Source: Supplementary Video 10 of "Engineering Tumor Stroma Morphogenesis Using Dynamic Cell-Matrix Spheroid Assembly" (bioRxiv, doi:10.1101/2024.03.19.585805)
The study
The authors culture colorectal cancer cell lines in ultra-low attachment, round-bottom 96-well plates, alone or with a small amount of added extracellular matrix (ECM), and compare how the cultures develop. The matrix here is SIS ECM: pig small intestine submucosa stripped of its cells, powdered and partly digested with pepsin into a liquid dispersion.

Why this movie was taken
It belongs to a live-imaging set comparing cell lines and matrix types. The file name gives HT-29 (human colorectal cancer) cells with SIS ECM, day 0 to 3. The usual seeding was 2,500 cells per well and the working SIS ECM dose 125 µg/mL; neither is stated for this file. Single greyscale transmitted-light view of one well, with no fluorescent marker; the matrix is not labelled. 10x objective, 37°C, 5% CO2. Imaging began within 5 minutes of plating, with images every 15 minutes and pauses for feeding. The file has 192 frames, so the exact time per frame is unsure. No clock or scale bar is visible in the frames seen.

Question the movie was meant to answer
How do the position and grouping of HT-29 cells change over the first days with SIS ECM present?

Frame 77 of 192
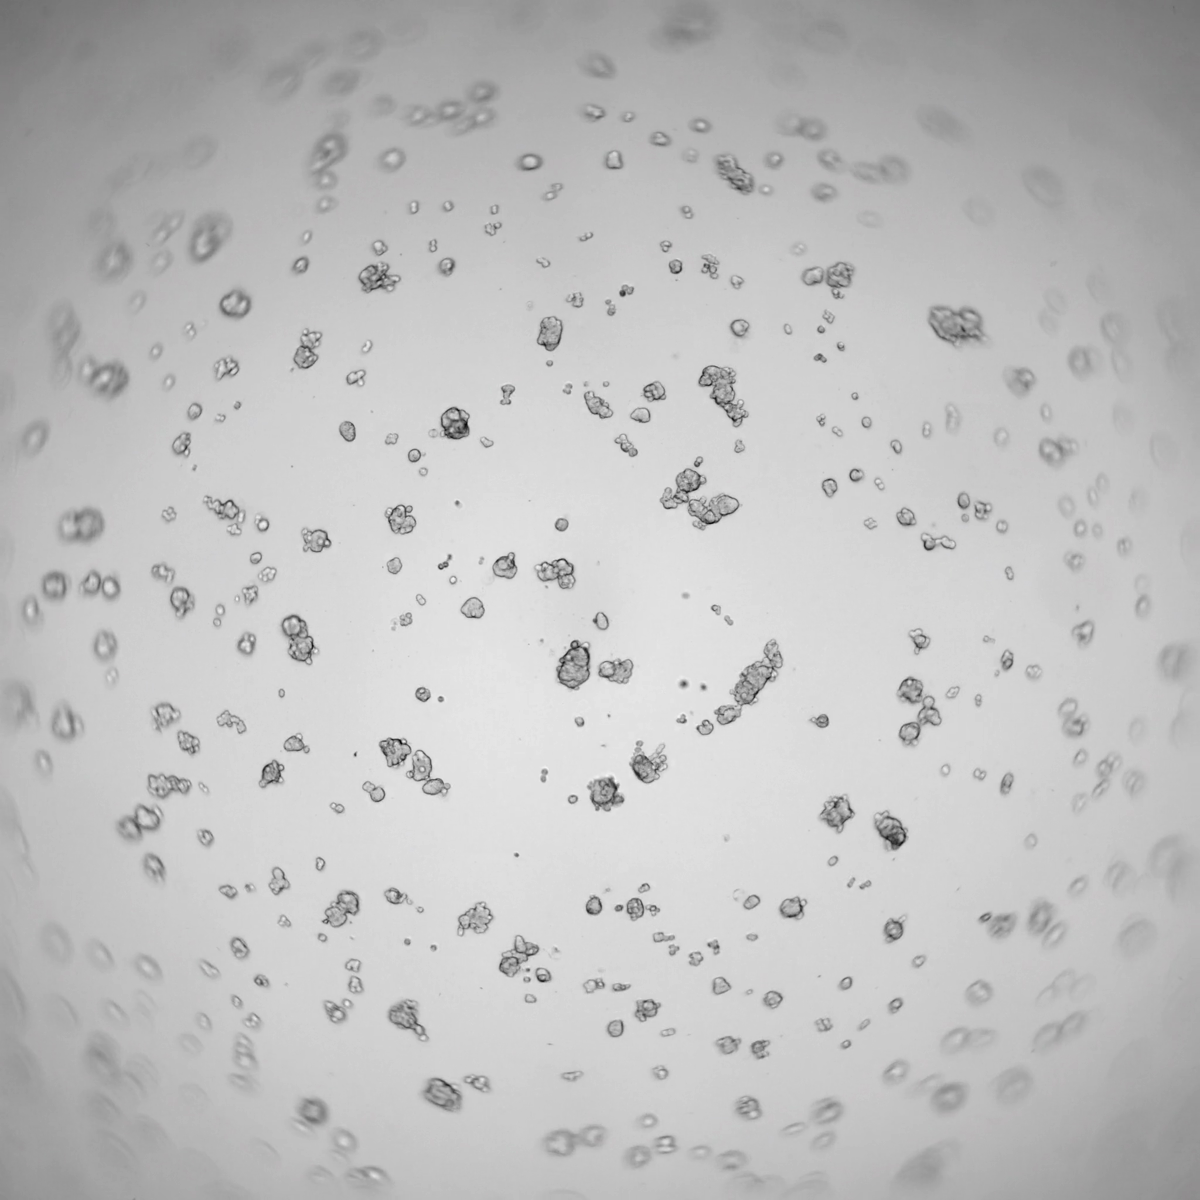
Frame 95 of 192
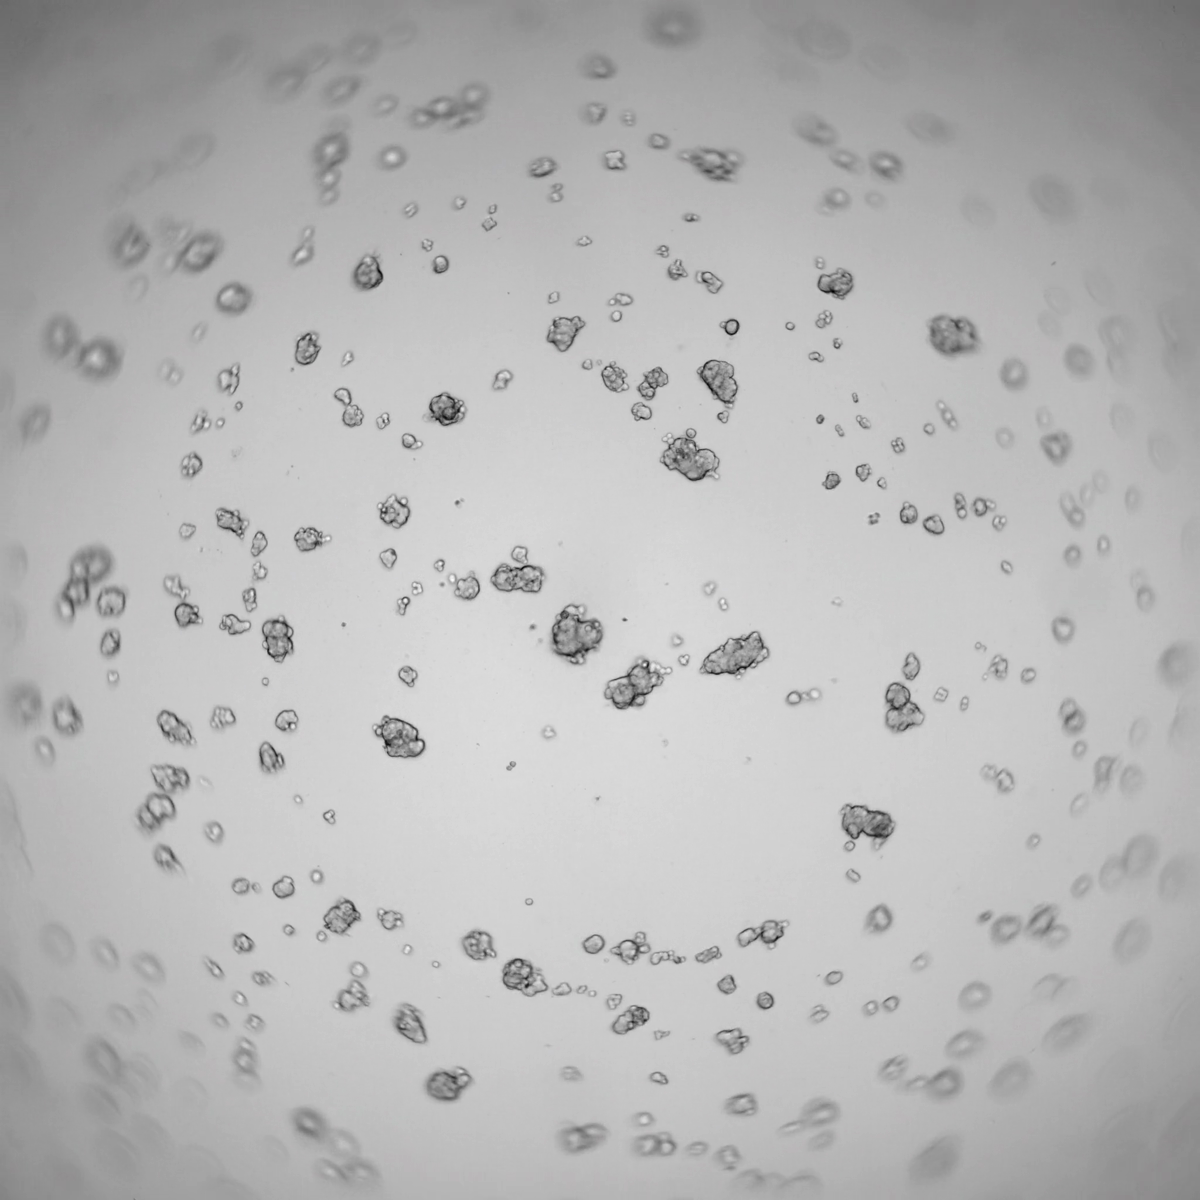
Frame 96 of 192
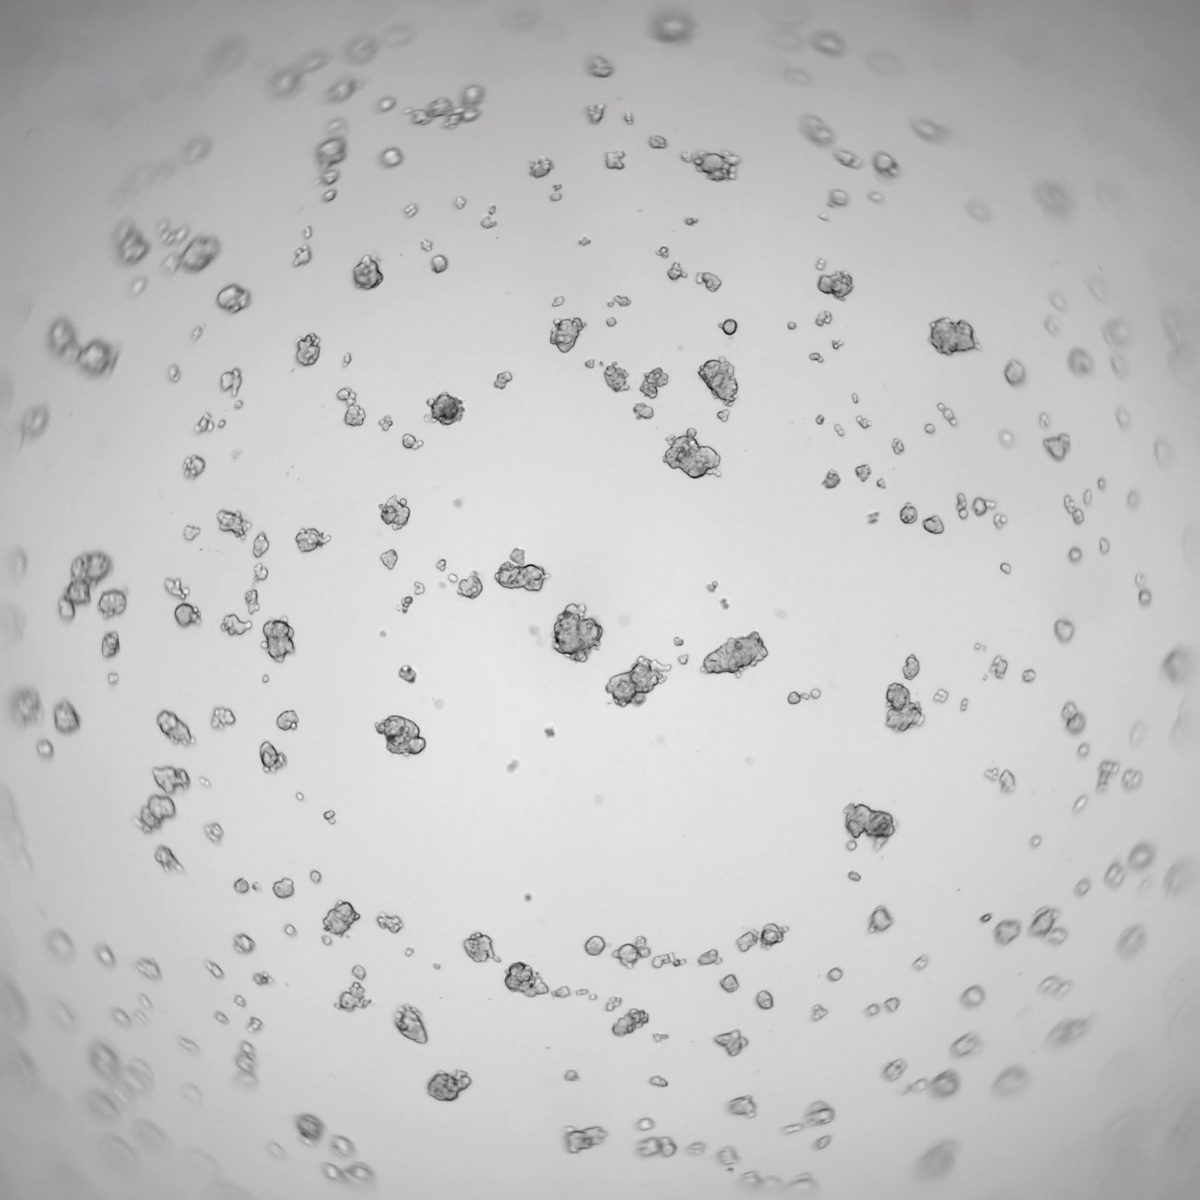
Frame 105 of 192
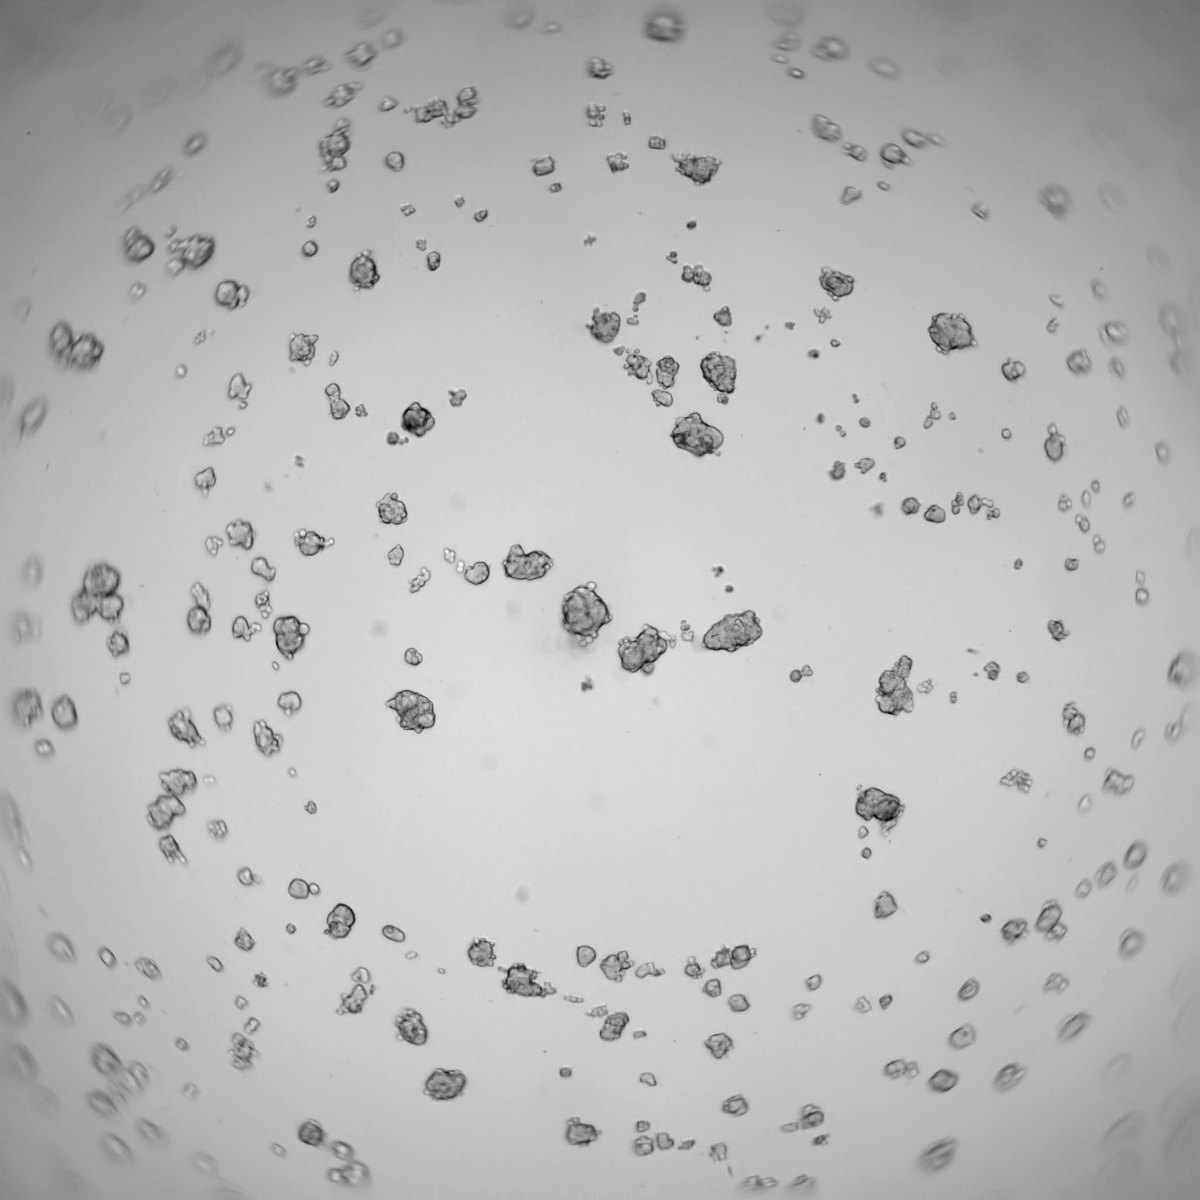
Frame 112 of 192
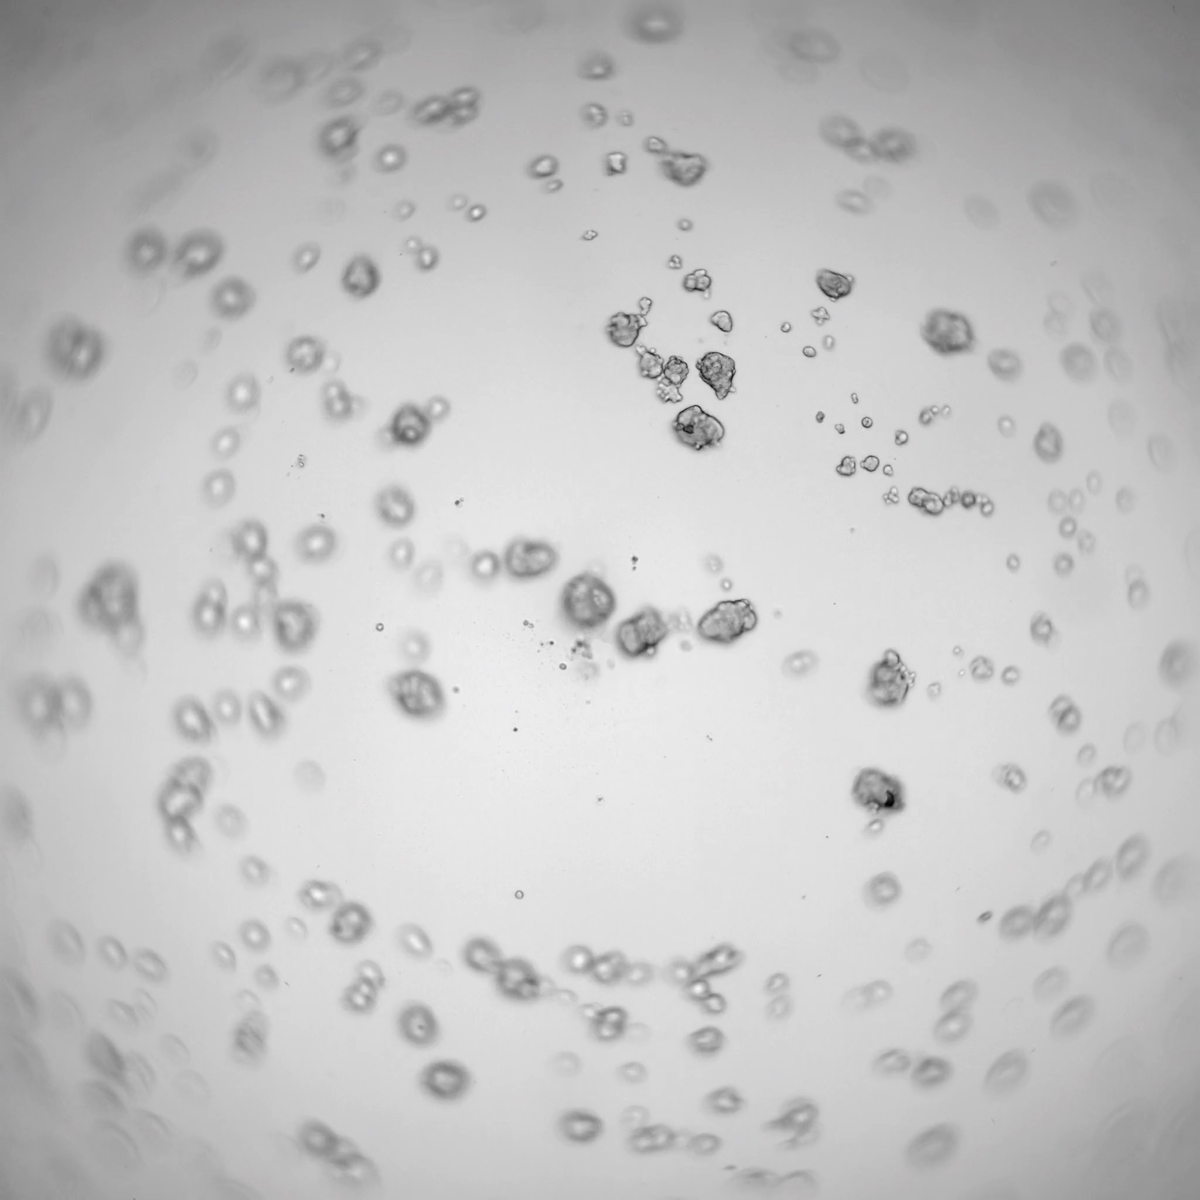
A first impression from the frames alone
A cell-free hole opens, aggregates line its edge, and the opening slows smoothly like a relaxing recoil. Seen: the pair below centre moves toward the central aggregate while clusters farther down move the other way and line up in an arc, leaving bare floor. By eye on the contact sheets the pair moves fastest around frames 82-95, then progressively slower through about frame 121, with no sharp stop. The large aggregate shows a similar slowing. Inference: a fast start followed by a long decay suits a tensed viscoelastic SIS ECM sheet that tears or thins and then relaxes, with aggregates collecting at the retracting edge. A brief feeding flow should end abruptly. The apparent pause in note 8 may simply be one small step in this decay.

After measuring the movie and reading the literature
Tumour clusters spring apart as a gap opens
In one well of colon cancer cells given a trace of gut matrix, a slowly widening gap suddenly opened faster, with clusters on its two sides moving in opposite directions within about two frames and then slowing, as might happen if an unseen stretched layer had torn.

The deciding tests could not be run: the matrix is unlabelled, there is no force perturbation, and the feeding times are not given. What follows is one opening event in one well.

HT-29 cells with SIS ECM form many small clusters. The paper says clusters move toward the well centre. Here a bare patch opens between a pair of clusters and an arc below it. The observation holds, with a correction. The gap was already widening at about 2 px per frame before frame 86. At about frames 86-88, 7 of 7 usable near-hole objects changed speed, five upward and two downward. Two of the five had been drifting toward the gap and reversed. Over six frames the pair moved 58 px up and the arc 28.5 px down. The gap then followed an exponential of 2.4 frames plus a creep of 4.6 px per frame, better than a line or single exponential. The first reader's smooth relaxation is therefore slow stretch, snap, and decay onto creep. The hole-radius measure does not resolve the snap.

Movement falls with distance from the hole and far clusters do not jump, which argues against a splice, missing interval or stage shift.

The best reading, at about even odds, is that a tensed transparent layer tore or came loose and then kept contracting. Matrix identity, tension and tear are inferred. Active pulling toward two centres explains the creep, less well the abrupt change. Flow is weakened but not excluded: one speck stayed on the floor while the pair left, but by eye it had moved toward the pair just before, and another speck moved with the pair.

In the five other movies, CT26 with SIS ECM opens a larger hole with most tracked clusters moving outward, yet shows no clean snap. MC38 with SIS ECM is mixed, first inward and later weakly outward. HT-29 with Collagen I hardly moves, HT-29 with Matrigel moves inward, and HT-29 alone forms one spheroid. These are single wells, so a general SIS ECM effect is not shown.

The paper proposes a connecting ECM mesh, and its CT26 still shows a bare centre. I found no text on holes, outward motion or recoil, but the supplementary figure pages, including HT-29 images from day 3, were not opened. Contractile hole opening is known in smooth muscle sheets (PMC10008632). What remains new is the sudden two-sided separation of tumour clusters without visible contact. It fits the paper's mesh idea but does not prove it. Labelled SIS ECM, laser cutting, a contractility inhibitor and the feeding log would decide.

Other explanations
1. Active contraction toward two centres, no tear: about 0.27. For: creep before and after, merging clusters, the paper's mesh idea. Against: abrupt two-sided speed change and decay.
2. Flow or a knock from feeding or plate motion, alone: about 0.17; it could also have triggered a tear. For: by eye one speck moved about 75 px toward the pair over frames 84-87 and stopped, and a second moved upward with the pair over about 86-93; feeding and plate motion occur. The second speck meets the first reader's refuting sign, but would also fit a particle held in matrix. Against: the first speck stayed within about 3 px over 87-102 while the pair moved on; far clusters did not jump; the motion is two-sided.
3. Merger of the two bodies of the pair, touching at about 87-88: about 0.05. It does not move the arc the other way.
4. Focus, splice or dropped-time artefact: about 0.01.

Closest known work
Nearest opened: PMC10008632 (targeted passages). Smooth muscle sheets open contractility-induced holes, modelled as viscoelastic fracture, then retract into clusters. Same: hole, retraction, clustering. Different: confluent attached muscle sheet. Left as new: separate epithelial tumour clusters in dilute matrix, without visible contact, springing apart.
PMC11188064 is the source preprint (listed; read by DOI): proposes a connecting mesh and inward coalescence; no tear or outward motion found.
PMC3382645 and PMC11069407: listings only, not opened; long-range collagen deformation, no rupture in the abstracts shown.

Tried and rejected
Median of all edge tracks hid the arc's motion by mixing near and distant clusters. About the image centre, main-movie tracks at 80-107 are not outward overall (29% outward, 38% inward of 79): the motion is local to the hole. Single exponential rejected. CT26 hole growth peaks at 6 px/frame in 27-33, falls to 0.93 and rises again to 2.2, which is not a clean decay. Automatic tracks of specks B and twodot failed and speck A is valid only from frame 87. Debris shift statistics are limited by search window and weak matches. Empty-circle radius in cells alone reflects a single central spheroid and MC38 radius is confounded by focus. Lifting of clusters not claimed.

